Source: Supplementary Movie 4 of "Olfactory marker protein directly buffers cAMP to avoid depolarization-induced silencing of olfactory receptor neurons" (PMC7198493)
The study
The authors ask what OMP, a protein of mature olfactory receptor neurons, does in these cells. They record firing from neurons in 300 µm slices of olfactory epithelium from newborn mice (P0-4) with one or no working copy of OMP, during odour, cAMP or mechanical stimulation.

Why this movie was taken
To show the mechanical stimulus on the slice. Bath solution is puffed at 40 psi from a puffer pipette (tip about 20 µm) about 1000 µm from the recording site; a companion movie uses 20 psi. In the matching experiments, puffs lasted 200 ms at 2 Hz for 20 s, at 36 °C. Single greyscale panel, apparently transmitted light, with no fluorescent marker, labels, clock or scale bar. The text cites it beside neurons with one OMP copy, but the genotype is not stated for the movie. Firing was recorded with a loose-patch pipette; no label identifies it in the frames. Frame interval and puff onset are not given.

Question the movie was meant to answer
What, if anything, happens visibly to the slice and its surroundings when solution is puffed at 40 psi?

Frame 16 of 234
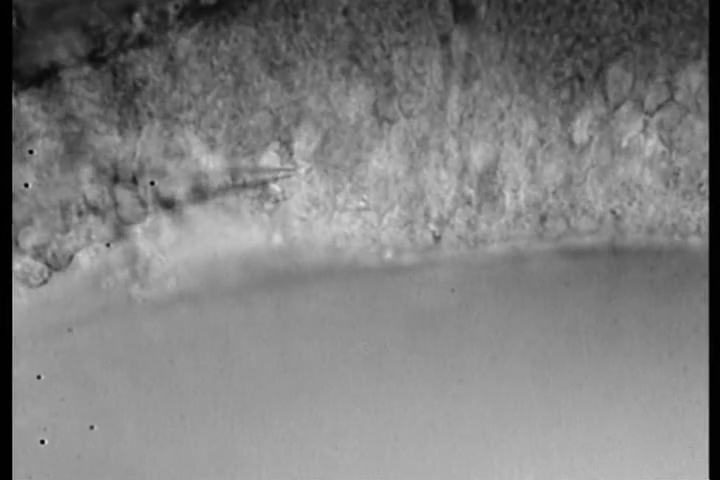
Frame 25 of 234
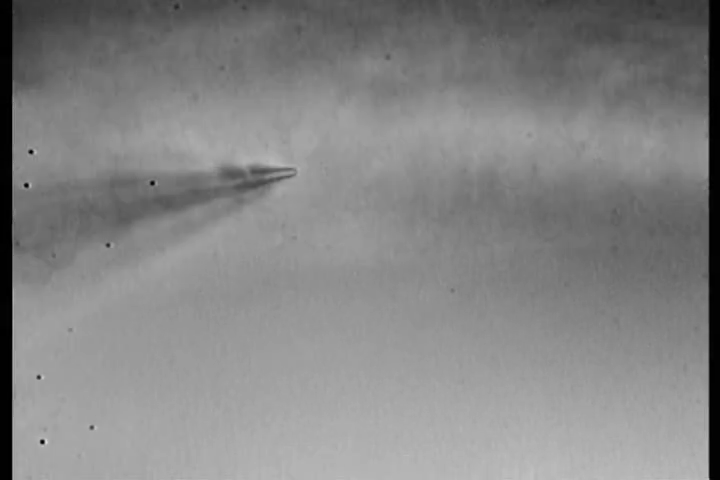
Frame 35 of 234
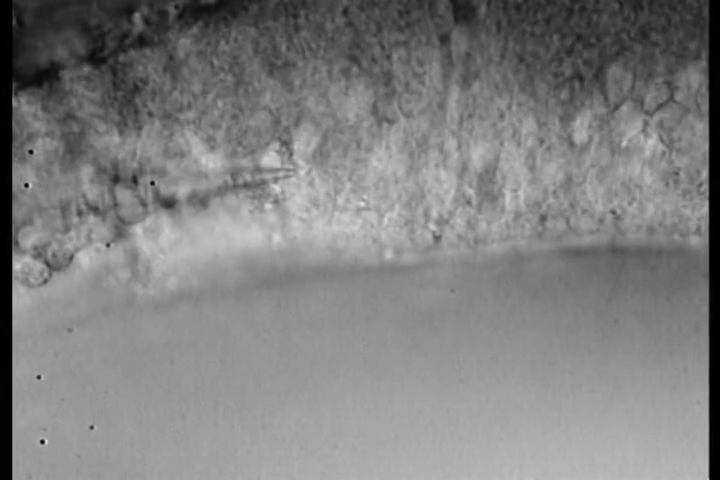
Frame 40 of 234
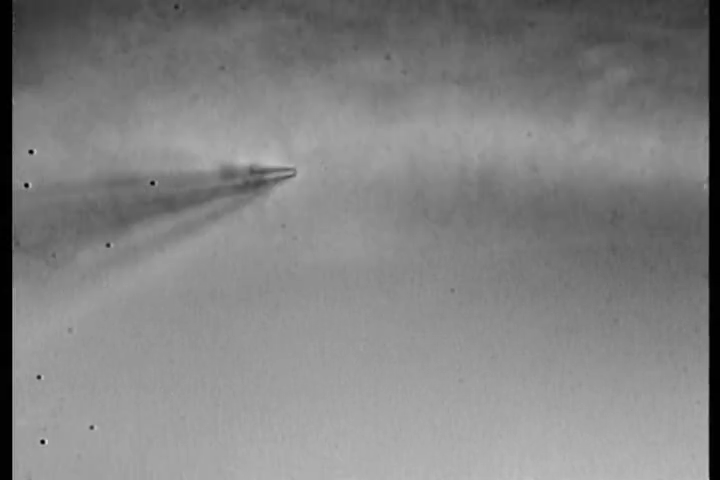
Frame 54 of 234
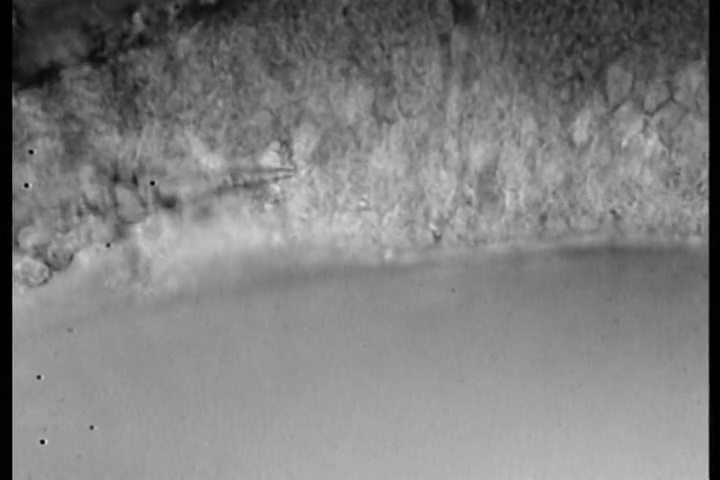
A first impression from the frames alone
Each 40 psi puff throws the whole slice aside and out of focus while the pipette stays still. Seen: at frames 10, 25, 40, 55, 70 and 85 all cell outlines dissolve within one frame, the pipette tip stays sharp, and the blurred border lies two to three cell widths basal. No recognisable cell sits at the tip in frames 25, 40 and 70. Inference: the stimulus loads somata, dendrites and the patch contact as well as cilia. Any firing change, or lack of one, in matching recordings could therefore include patch disturbance or soma stretch. According to the notes, the companion 20 psi movie shows roughly half the border shift with outlines partly kept, so the confound grows with pressure.

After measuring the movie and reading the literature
Strong fluid puffs jolt the whole tissue slice
In one slice of mouse smell tissue, each of six strong fluid puffs threw the whole visible tissue out of focus for about two video frames while the pipette tip stayed put, and a small area just ahead of the tip did not return to its old arrangement, unlike after weaker puffs.

First, what cannot be tested: the movies hold no seal resistance, no electrical trace, no depth reading and no identifiable cell on the tip. They show that the slice moves. They do not show what that does to firing.

What is seen: in 6 of 6 puffs at 40 psi (frames 10, 25, 40, 55, 70, 85), tissue sharpness drops to 2-5% of normal in one frame. The pipette tip stays sharp and within about half a pixel, and camera dust is fixed. So the tissue moved, not the microscope. Focus is mostly back by the third frame. The 20 psi movie, apparently the same field, shows 6 of 6 weaker jolts (13-18%). This is one movie per pressure and probably one slice.

The first reader's description holds with limits. The apparent border shift is about 64 px against 28 px, but another border marker moves 30 px against none, and one region did not shift at the first puff. When sharp again, tissue lies about 6 px along the epithelium, not basally. With the puffer drawn above the slice, I infer mainly depth motion.

Recovery differs. At 20 psi tissue returns within 0.25 px. At 40 psi it is 2.35 px off before the second puff and 4.35 px before the sixth, then eases to 1.35 px. Texture ahead of the tip also loses its match step by step, to 0.76 against 0.95 elsewhere; 20 psi shows no such loss. Against reading this as harm by the tip: the worst spot is about 50 px ahead of it, the near-tip window is second lowest of 15, the first puff alone gives nothing special there, and focus change or creep may contribute.

Does this undermine the firing data? Mostly not at 20 psi. Adenylyl cyclase inhibitors abolish the change while spikes continue (3 Het and 5 KO with BPIPP; 14 and 11 with SQ), and hyperpolarisation restores KO firing during puffs in 5 recordings. Drug-dependent differences between WT and Het also appear under the same puff. For mechanical coupling, the current carries a 2 Hz stimulus peak in both genotypes. Every drug test I found is labelled 20 psi, so 40 psi values remain less protected.

The paper calls this 'mechanical turbulence' and shows the movies; I found no measurement of slice motion. A jet moving soft tissue is ordinary. The value is a caution about 40 psi, to be tested with seal resistance, spike shape and an inhibitor at that pressure.

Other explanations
1. Camera shake, refocus or splice: about 1%. Against: tip and dust fixed, strict 15-frame period, same in the 20 psi movie.
2. Refraction by the injected stream instead of tissue motion: about 4%. For: brief strong blur. Against: tip in the same view stays sharp; tissue is still about 6 px off when sharp again.
3. Active contraction: under 1%. Against: one-frame onset locked to puffs and scaling with pressure.
4. Firing change is mainly patch artefact: about 10%. For: relative motion of tissue and tip; a 2 Hz 'Stim' peak in Het and KO current spectra, a wavering baseline in the SQ trace, and lower Het spikes in the 3 s train by eye. Against: the 20 psi controls above; occasional full-size spikes in the 40 psi KO example and prompt return afterwards.
5. Local change ahead of the tip is slow creep, focus change or ordinary tissue slip, not damage at the tip: about 35%. For: a vertical drift there goes on after the puffs (1.65 to 2.3 px); overall sharpness rises after frame 95, so focus may have changed; the minimum lies about 50 px ahead of the tip, not on it; after the first puff the area is not unusual (rank 3 of 15). Against: fall at each of puffs 1-5 intervals; coarse smoothing keeps the deficit (0.81 vs 0.98 at frame 234); 20 psi shows none.

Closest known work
Nearest opened: PMC7198493 (the source): its own two movies contain the same jolts. Left as new: only the measurement, the 20/40 psi difference in recovery, and the note that the controls found are at 20 psi. PMC7986538 (opened, passages): loose-patch of mouse olfactory neurons with stated 30-50 MOhm seals, chemical stimuli; no tissue motion found. PMC8007577, PMC7065616 (air-puff deformation and viscoelasticity of cornea), PMC6305551 (slice position by video during oedema): listing or abstract only. Two recalled mechanosensitivity papers were not available under the ids tried, so the literature check is incomplete.

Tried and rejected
My own earlier claim 'at the recording tip' is narrowed: sliding the same window along the depth, the near-tip window ranks 2 of 15 (the next window to the right is lowest), with the minimum at x340-356, about 50 px ahead of the tip; after puff 1 it ranks 3 of 15. Phase correlation on fully blurred frames gives near-zero shift with poor tissue correlation and was not used. At 20 psi some mid-field edge values are bimodal (195 or 232-233). Tip in the 40 psi and 20 psi movies differs by 2.15 px vertically, so the pipette or field moved slightly between movies. Bath brightness is permanently higher after the first 40 psi puff (158 -> 168); correlation is little affected by this but it was not corrected. A bright spot at the tip in frames 11, 26, 41 cannot be identified; cell attachment or loss is not shown. A low-correlation patch left of the tip is drifting debris.

